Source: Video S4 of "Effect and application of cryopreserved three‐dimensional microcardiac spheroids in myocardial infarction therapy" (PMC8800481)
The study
The authors make cardiomyocytes from human pluripotent stem cells (an NKX2.5 eGFP/w reporter embryonic stem cell line, and induced pluripotent stem cells), look for a surface marker to purify them, and test small aggregates of them for storage and for transplantation in a rat infarction model.

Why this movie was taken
The text cites Live Images S2-S4 where individual contracting cardiomyocytes were used for a single-cell array in the marker search. The movie has no descriptive caption, so its exact content is inferred. It appears to be a plain transmitted-light view through a round microscope field, in one panel, with scattered separate cells and a tapered tool entering from the right, probably a collecting pipette (the text does not name it). No fluorescence is evident in the frames supplied. Which cell source is shown is not stated; the cells may not be the stem-cell-derived ones. No clock, frame interval or scale bar is given.

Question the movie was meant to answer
How do the tool and the individual cells behave during handling, and do any cells move, change shape or change position?

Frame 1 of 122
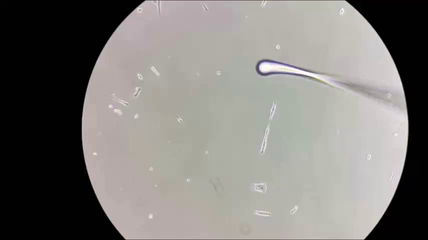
These are single cells freed from their tissue or culture and lying apart in fluid, probably heart muscle cells waiting to be picked one by one. Many are slim, straight-sided rods, and with no stain their outlines come only from how they bend light. A rod is the form a mature ventricular myocyte keeps after enzymatic isolation, because its myofibrils run lengthwise in parallel. Stem-cell-derived cardiomyocytes usually round up when dissociated, so these rods may well be adult heart cells, though the frame cannot settle their source.

In a living myocyte, depolarisation lets in calcium, which triggers more release from the sarcoplasmic reticulum; myosin then pulls on actin and the rod shortens, relaxing as calcium is pumped away. The long, segmented rod beneath the tool may be two or more myocytes still joined end to end, as they are at intercalated discs. The small round bodies could be hypercontracted or dying myocytes, other cell types or debris.

The tapered tool, probably a glass collecting pipette, ends near that long rod without touching it, and its blurred shaft slopes out of the focal plane. Handling will test whether cells stay put, drift with the fluid or shorten by themselves; one still frame cannot show beating.

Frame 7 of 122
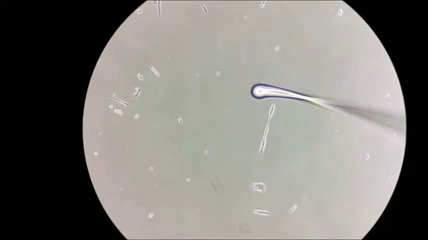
The cells stay where they lie while the tool comes down to the long rod, slowly at first and then in a larger step just before this frame. Its shaft now sits close beside the rod's near end, yet the rod keeps its angle and length, and neighbouring cells hold their arrangement apart from a small shift shared by the whole view. Fluid dragged along by the tool is therefore not carrying them, probably because they have settled on the dish floor and cling weakly to it.

No rod visibly shortens in these frames. Healthy adult ventricular myocytes are typically quiescent without pacing, whereas many stem-cell-derived cardiomyocytes beat spontaneously, so the stillness fits the adult-cell reading but does not prove it; a short, untimed sample could miss a twitch.

The tool's blunt, bead-like end shows no clear opening, so it might be a solid or fire-polished glass probe rather than a collecting pipette. No contact or suction is evident yet.

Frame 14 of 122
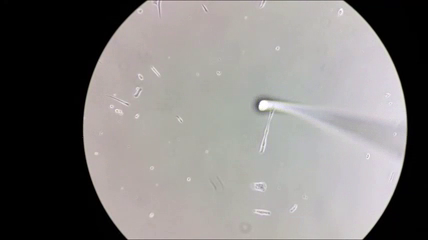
The long rod stays at rest as the tool tip moves over its near end. The tool barely moves at first, then crosses to the rod in the last few frames. The rod's far end and its angle do not change, and no neighbouring cell shortens or drifts. Either the rod is not being touched or it clings firmly enough to resist the tool. Overlap in this view is not proof of contact: the tip has lost its sharp outline while the cells stay in focus, so it has probably been lifted above them, leaving a fluid gap.

Touching a myocyte can stretch its membrane and, in other work, trigger a calcium-driven twitch; a damaged membrane lets calcium flood in, and the cell hypercontracts into a ball. The rod shows neither response, though its near end is now partly hidden. Its segments also look less distinct at this focus, so my suggestion of myocytes joined end to end is less secure.

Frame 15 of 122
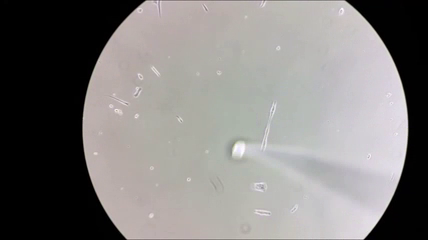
The long rod comes out from under the tool intact: its near end is uncovered again, and the cell is neither torn loose nor balled up. In this single step the tool sweeps along the rod and past its far end, the largest move so far, yet the rod keeps roughly its full length. A leaky membrane would be expected to let in calcium and lock myosin onto actin in a sustained contracture, so the sweep probably did no serious damage. The tip is blurrier than before, which suggests it passed above the cell without gripping or aspirating it.

The far end looks displaced by a few pixels, but the shaft now overlies it and could bend its image, so I would not call this a pull or a twitch. Neighbouring cells stay settled. With the rod uncovered, two thicker stretches and a thin waist reappear, partly restoring my suggestion of two myocytes joined end to end, though one stretched or folded cell could look similar.

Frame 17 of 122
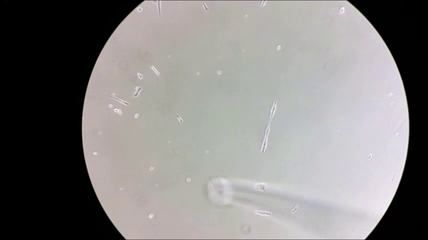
The long rod keeps its length and angle once the tool has left it, so the pass produced neither a lasting contracture nor detachment. Its last covered end is now clear and lies in line with the rest of the cell, so the small displacement I noted there was probably bending of light by the shaft. Two thicker stretches joined by a thin waist still allow for two coupled myocytes, but no cell border is resolved.

The tool moves on in two steps and now overlies a faint, paired-line cell beyond the rod. That cell's thin contrast may mean it lies out of focus or has lost contents through a leaky membrane. It is too obscured to tell whether it was touched or drawn in. The blocky cell and short rod beneath the shaft stay settled, with only slight shifts that refraction and refocusing could explain.

The tip now looks ring-like, which favours a hollow pipette over the solid probe I suggested, though defocus can also make a ring.

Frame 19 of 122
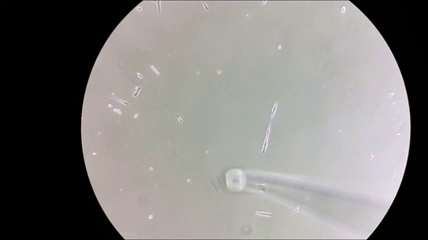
The faint, paired-line cell is still in place after the tool has passed over it, so it was neither drawn in nor swept away. Its two lines lie about where they showed through the tip before, now just outside it. The tool drew back slightly at first, then moved further toward the long rod, and its end became smaller and sharper. It has therefore probably come down closer to the level of the cells.

The faint cell remains low in contrast while its neighbours are crisp. A cell that has lost soluble protein through a leaky membrane bends light less, so a ghost-like dead myocyte is possible, but a thin or slightly out-of-focus cell would look similar.

The long rod keeps its length and angle, and the blocky cell, now between the shaft's edges, stays settled; the slight outward shift is shared by the whole view. No twitch or contracture is visible. The sharper rim around a darker centre strengthens the hollow-pipette reading, but no suction is evident.

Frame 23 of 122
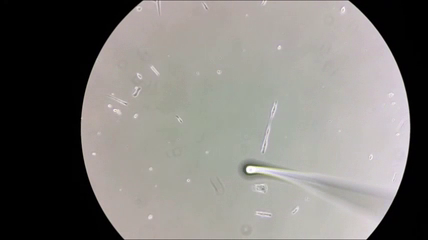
The myocytes remain relaxed and settled as the tool comes back toward the long rod, stopping short of the end it left last. The tool moves little at first, then in the last two steps shrinks to a small, sharp bead, so it has probably come part of the way down toward the cells' level. The rod keeps its length and angle, with no sign of a twitch, contracture or drag from the moving fluid.

The faint cell, now uncovered, shows a thin outline that curves closed at one end around an almost empty-looking interior. Its edge is fine rather than broadly blurred, which modestly favours a leaky, ghost-like cell over simple defocus; a very thin, flattened cell remains possible.

The blocky cell has not moved; its apparent change is mostly the shaft leaving it. Its short, broad, granular body could be a partly contracted myocyte, but that is a guess.

The central ring has largely vanished, but the bright bead of focused light would hide an opening, so its loss is no evidence against a hollow pipette.

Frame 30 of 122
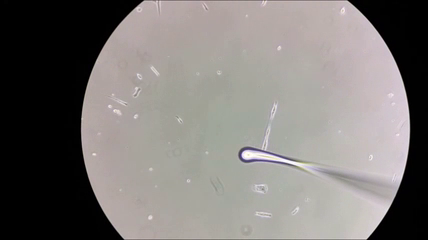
The long rod stays relaxed as the tool lowers toward the end it passed last, which now becomes the rod's near end, and its shaft crosses that end. The visible part looks shorter only because the near end is covered: the opposite end, the angle and the spacing of the thicker stretches are unchanged. A contracting myocyte would have drawn those stretches together, so its actin and myosin are probably still in the resting, low-calcium state.

The tool shifts little at first, steps to the rod, then creeps over it while its edge sharpens and its tip broadens. The small bead was probably light focused by glass still above the cells, and only now is the tip nearing their plane. The thin line inside it could be a lumen or simply light focused by the glass.

Contact is now more plausible, but no dent, pull or suction shows. The blocky and faint cells remain settled, so the approach stirs the fluid too gently to dislodge them.

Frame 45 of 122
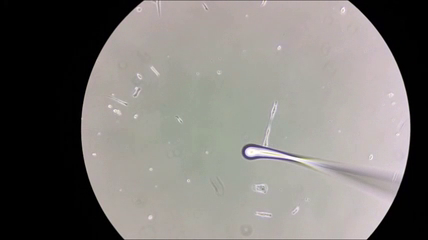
The long rod stays relaxed and anchored while the tool backs off and comes down on it a second time. The tip shrinks to a compact bead with a dark halo, draws back along its shaft and then away from the rod, and finally widens again with a sharp edge over the near end. This reversible change fits the tool being raised and lowered, so the rod has not swollen or shrunk beneath it.

As the tool moves off, more of the rod's near end shows, still slender and in line with the rest. If the tip did touch it at the first lowering, the cell neither stuck to the glass nor was sucked in, and its membrane probably stayed sealed, since calcium leaking in would be expected to leave a lasting contracture. A missed contact would look the same, so this is not a test of excitability.

The blocky and faint cells also stay put, and no spontaneous twitch is visible, though a brief one could fall between frames.

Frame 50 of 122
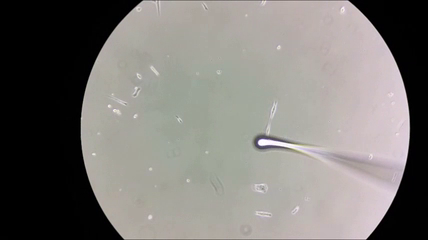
The long rod's near end is pushed aside, the first clear sign that the tool touches and moves a cell. As the tool retracts along its shaft and slides further up the near part of the rod, a thin bright tail turns off the rod's line and runs along the upper rim of the glass, where a straight end would have lain hidden beneath it. The far end, and the stretch between the two thicker parts still in view, keep their position and angle, so only the end under the glass gives way.

The bend appears in the tool's one larger step, so it is probably passive: the glass deflects a flexible cell end rather than triggering myosin. The spacing of the visible thicker stretches does not change, so their sarcomeres are not detectably shortening, and no lasting contracture follows in these frames.

Afterwards the tip's bright core narrows and its rim thickens, probably because it rises slightly off the cells' level. The tail is then covered, so the frames cannot show whether it springs back, sticks or is gripped. The blocky and faint cells stay settled, so direct contact explains the bend better than moving fluid.

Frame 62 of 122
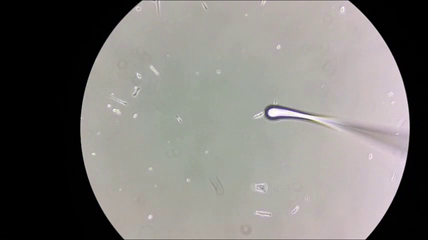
The long rod is now folded and swept aside by the tool. As the tip lifts and backs off, the near end shows as a kinked tail, then lies almost straight again, so this first bend is at least partly elastic. The tip then broadens and sharpens over it and bends it sharply the other way. When the tool sweeps up toward the far end, a thick piece, probably the near stretch, swings out and lies beside the tip, while the rod's far end stays in place.

The fold travels with the glass. It first lies about two thirds of the way from the far end, near the middle thickening, then about halfway along, before the tip hides it. The rod therefore bends where it is pushed and is compliant at more than one place, so the thin waist is not the only hinge. Its near part clings weakly enough to be swept off, while the far end still holds.

The movement follows the tool, so it is probably passive bending rather than myosin-driven shortening. The displaced piece has not visibly balled up into contracture. It lies outside the glass, which suggests pushing or sticking rather than aspiration. Neighbouring cells stay settled, making general fluid flow an unlikely cause.

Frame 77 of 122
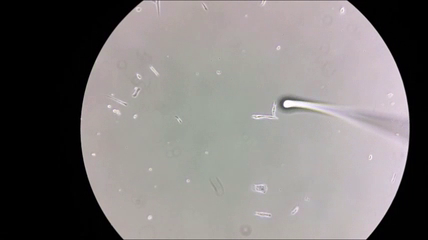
The long rod has folded into an L rather than been pulled apart, and it keeps that shape when the tool moves off. The tip broadens, withdraws enough to show two arms meeting at a corner, then returns over the corner and finally slides away. By then the displaced arm has turned a little further, while the far arm stays in its old line and nearly in place.

The corner now sits about a third of the way from the far end, beside the former thin waist, and each arm remains nearly straight. A small spur beyond the corner suggests two cell ends meeting there, which favours two myocytes joined by a flexible or partly broken junction; one kinked cell is still possible, since the fold reached this place by moving with the tool.

The two arms together span only about four fifths of the original rod. Overlap at the corner or a tilted near arm would explain this, but some shortening of that arm cannot be excluded. Neither arm balls up, arguing against gross membrane rupture. Titin and the cytoskeleton make a myocyte elastic, so the lasting fold suggests that the arms cling to the dish or that the junction has yielded. The cell has been pushed but not collected. Neighbouring cells stay settled.

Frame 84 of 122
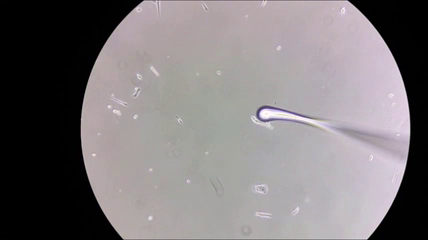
The tool now pushes the far arm off the spot it had held, so the attachment there was limited rather than firm. The tool first draws back slightly while its tip broadens and sharpens, probably lowering to the cells' level. It then crosses to the upright arm and sweeps down over it quickly. The upper end of that arm should still show beyond the shaft, but only a dark speck remains there, perhaps a scrap of membrane stuck to the dish or unrelated debris.

As the far arm goes, the other arm swings about its free end, which barely moves, while the former corner is carried away from the tool. The two arms are therefore probably still linked and transmitting force, and the remaining hold now lies at that free end. The far arm may be folded beneath the tip, torn or drawn in; the glass hides which. The visible arm looks irregular but has not rounded up, so gross contracture is not evident. Neighbouring cells stay settled, which favours direct pushing over flow.

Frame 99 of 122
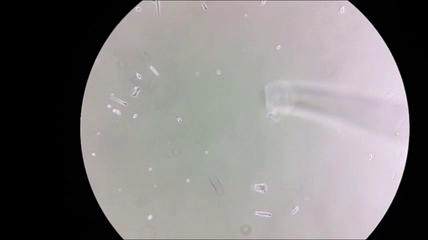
The myocyte rod has now lost its last hold on the dish and is being carried by the tool. The tip first crosses the near arm so that only its free end shows. Then it draws back, and a short bright piece with a hooked free end comes out, straightens and turns to point along the pull. The free end holds back, then slides by about a quarter of the original rod's length, so its grip on the dish has failed.

A blurred band joins this piece to the glass. It is nearly as broad as a cell arm, and when the tool starts back it stands at an angle to the bright piece, so the two again form an L. The band is therefore probably the far arm, lifted out of focus, with the tool holding its outer part. The arms would then still be linked, and the junction carries the pull. A stretched sheet of membrane could look similar.

The tool then covers the piece and changes height. Its end becomes broad and square, which favours a hollow pipette, and only a small rounded body is left at its lower rim. The body could be the rod seen end-on or largely inside the glass, or a cell hypercontracted after its membrane tore, as membrane disruption causes in isolated rat myocytes (PMC8484475). The blur cannot separate these. Neighbouring cells stay settled, so any suction is weak or very local.

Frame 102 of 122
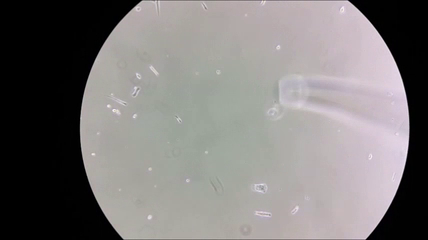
The small round body left from the towed rod now lies just outside the glass, so at least this piece has not been aspirated. The tool withdraws mostly in the first two steps, then slows as its square end sharpens. The body shifts only slightly while the tip's end moves about two body-widths, so any remaining link must be slack or stretchy. Its halo still meets the tip's corner, leaving a sticky strand possible but unresolved.

No rod appears on the dish uncovered by the tip. The body could be a myocyte rounded by hypercontracture, if tearing let calcium in and locked myosin onto actin, or a rod tilted up and seen end-on. Its concentric rings suggest that it sits off the focal plane while the settled cells stay sharp, so it has probably been lifted from the floor, which favours the second reading modestly; a spherical cell can also give rings. The rest of the rod may be inside the tip, but the faint marks there could be glass. Neighbouring cells stay settled.

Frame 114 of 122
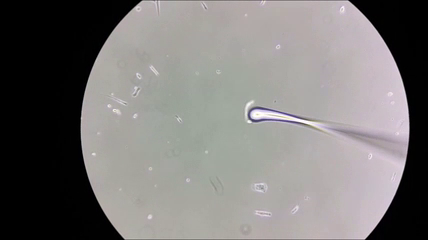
The towed myocyte material is still elongated and hangs at the outside of the tool. The round body first travels with the tip: it disappears behind the glass and comes out on its other side, while the dark speck left on the dish stays put. As the tip drops and sharpens, the body gives way to a slim, bright, already curved piece with beads, later a small knob, at its base. My suggestion of a hypercontracted ball is therefore probably wrong; the body was more likely this piece seen nearly end-on, lifted clear of the floor.

The piece then follows the tip away from the rod's old site and back again. Following in several directions means it is held, not just pushed, perhaps through sticky membrane or extracellular matrix. On the return it wraps more closely around the blunt end. That looks passive, and a pliable, damaged cell is plausible, though fluid drag or contact with the dish could also bend it.

While raised, the square end shows a dark centre in a bright rim, as an open pipette mouth would; in another movie of this study an open-mouthed pipette draws a labelled cell inside. Here nothing cell-like is visible within the glass, so the cell is being carried by sticking rather than aspirated. The piece may be one arm of the original rod or both folded together; neighbouring cells stay settled.

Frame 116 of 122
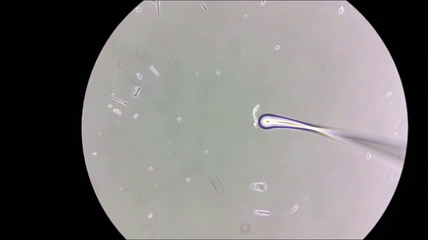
The towed myocyte piece is only loosely held by the tool. It stays against the glass at first, then follows as the tip backs away in the last step, but it moves less far than the tip and a narrow gap opens between them. A short, stretchy strand, perhaps of membrane or matrix, could pull it this way. Fluid dragged behind the tip might also carry a freed piece this short distance, whereas settled neighbours further off do not move.

The piece keeps its curve although the glass no longer presses along it. An intact, relaxed myocyte would tend to spring back toward a straight rod, helped by titin and microtubules. The lasting bend is therefore compatible with a damaged internal framework, but an unseen tether could equally hold it curved. It has not clearly shortened or balled up, so nothing here indicates active contraction, and it remains outside the glass.

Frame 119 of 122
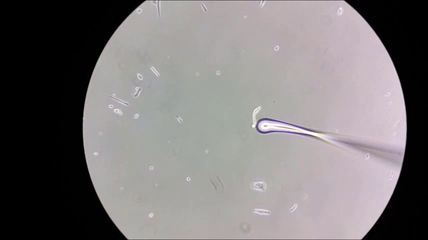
The myocyte piece is tethered to the tool mainly through the knob at its base, and it swings as the tool moves. Nothing changes at first. The tip then backs off and the knob follows across a narrow gap. When the tool returns past its starting point, the knob is carried back with it, while the opposite end shifts little. A sticky strand of membrane or matrix at the knob would explain both movements. Fluid stirred by the glass should carry the whole piece more evenly, although flow is strongest next to the tip. The lagging end may drag on the dish or simply resist through viscosity.

The piece opens into a gentler curve as its base is carried outward, so its shape depends at least partly on load, which weakens the bend as evidence of a damaged internal framework. These changes coincide with tool movement, so they look passive rather than myosin-driven. The piece remains outside the glass, and its neighbours stay settled.

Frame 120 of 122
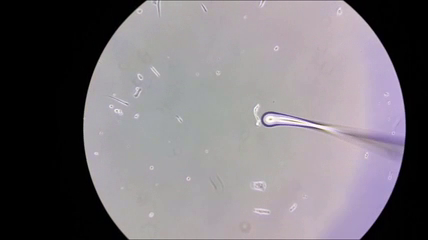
The towed myocyte piece follows the tool again, and its length stays about the same, so this is passive towing rather than sarcomere shortening. As the tip backs off in this single step, the knob at the piece's base moves with it, though less far, while the opposite end swings little but shifts slightly in the direction the tip rose. The piece therefore turns more upright around its moving base. This supports a tether at the knob, probably a strand of membrane or matrix, though none is resolved and fluid drawn behind the glass could add to the pull.

Because the far end now shifts too, it is probably not fixed to the dish; viscous drag explains its lag better than the dish contact I suggested. The outline looks more uneven, which could mean damage or simply that the piece has rolled. It remains outside the glass, with no aspiration visible. Neighbouring cells stay settled, and the tint spreading from one edge is probably uneven illumination, not a cell response.

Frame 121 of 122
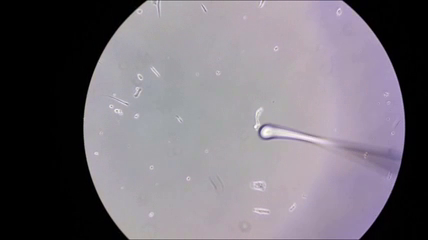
The myocyte piece reverses with the tool and stays outside the glass, so it is still being moved passively. In this single step the tip sweeps back toward the blocky cell, and both ends of the piece shift the same way by a similar, much smaller distance. The piece also turns slightly as its knob swings outward beside the tip. Its length hardly changes, so sarcomere shortening is not evident.

Such even movement makes me less sure of a tether only at the knob, since fluid dragged by the glass could carry a freed piece in this way. A slack or stretchy strand, or brief contact at the knob, would also explain why it moves less than the tip.

The small cell now under the shaft looks distorted because the glass bends its image. The faint, blocky and other neighbouring cells stay settled, so any flow is very local, and no twitch is visible in them.

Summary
These separate cells are probably heart muscle cells, and many keep the rod shape that lengthwise myofibrils give a mature myocyte. Myosin would shorten such a rod when calcium rises, while titin and the cytoskeleton give it elasticity. No clock is given, so times are frame numbers.

Through frame 45 the long rod stays relaxed and settled while the tool passes over it; contact is unproven. By frame 47 the tool bends the rod's near end, and by frame 62 it has folded the rod, the fold travelling with the glass. By frame 77 the rod lies in an L. By frame 84 the far arm has been pushed from its place, and by frame 99 the last hold on the dish has given way, the two arms probably still linked while they are towed (frames 92-96). From frame 99 to 121 a remaining piece stays outside the glass and follows it, at first lifted off the dish, probably by a sticky strand, local flow or both. Neighbouring cells stay settled throughout. The rod's movements track the tool, so they look passive, and no beating is visible.

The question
The movie answers this partly. The tool rises, falls and sweeps repeatedly, and only the long rod clearly changes. It keeps its place and shape early (frames 1-45), bends at one end (47), folds (56-77), is displaced (83-84) and is towed (from about 92). Neighbouring cells, including the blocky and faint ones, hold their arrangement apart from shifts shared by the whole view.

Handling therefore moves and deforms one cell or cell chain without visibly disturbing the others. Collection is not shown: the last piece remains outside the glass. The tool is probably an open pipette, because its raised end shows a dark centre in a bright rim (frames 103-104) and another movie of this study (S2) shows an open-mouthed pipette drawing in a labelled cell. Contraction is not seen, but repeated frames, small cells and unknown timing mean brief or small twitches could be missed. Cell identity and source are unproven: rods that stay quiet fit adult myocytes, but some stem-cell-derived atrial-like myocytes are also rod-shaped and quiescent (PMC10150206).

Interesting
First, the rod's fold moves. It lies about two thirds of the rod's length from the far end at frame 58, about half at 59 and about a third, beside the thin waist, at 77. So the rod is compliant along its length, yet the lasting corner with its small spur sits by the waist. The rod is also about three times as long as the short rod near the blocky cell, so it may be a chain of myocytes joined by intercalated discs; gentle digestion does leave such end-to-end pairs of adult ventricular myocytes (PMC12970497). One long, locally weakened cell is possible. My confidence is low to moderate. Staining N-cadherin, connexin 43, membrane and nuclei would test this.

Second, visible length falls although no contraction is seen. The two arms of the L span about four fifths of the original rod (frame 77), and the final piece about half (frames 116-120). Overlap, tilt, loss of one arm, both arms folded together or slow contracture could each explain it. My confidence in any one is low. Calcium and membrane-dye imaging with sarcomere measurement during handling would separate tearing from contracture, and pacing beforehand would show whether the quiet rod was excitable.

Third, the faint cell keeps a thin outline around an almost empty interior (frames 62, 102, 121). It may be a leaky, dead myocyte; a very thin cell is an alternative. My confidence is low. Propidium iodide with calcein, plus a focus series, would tell.

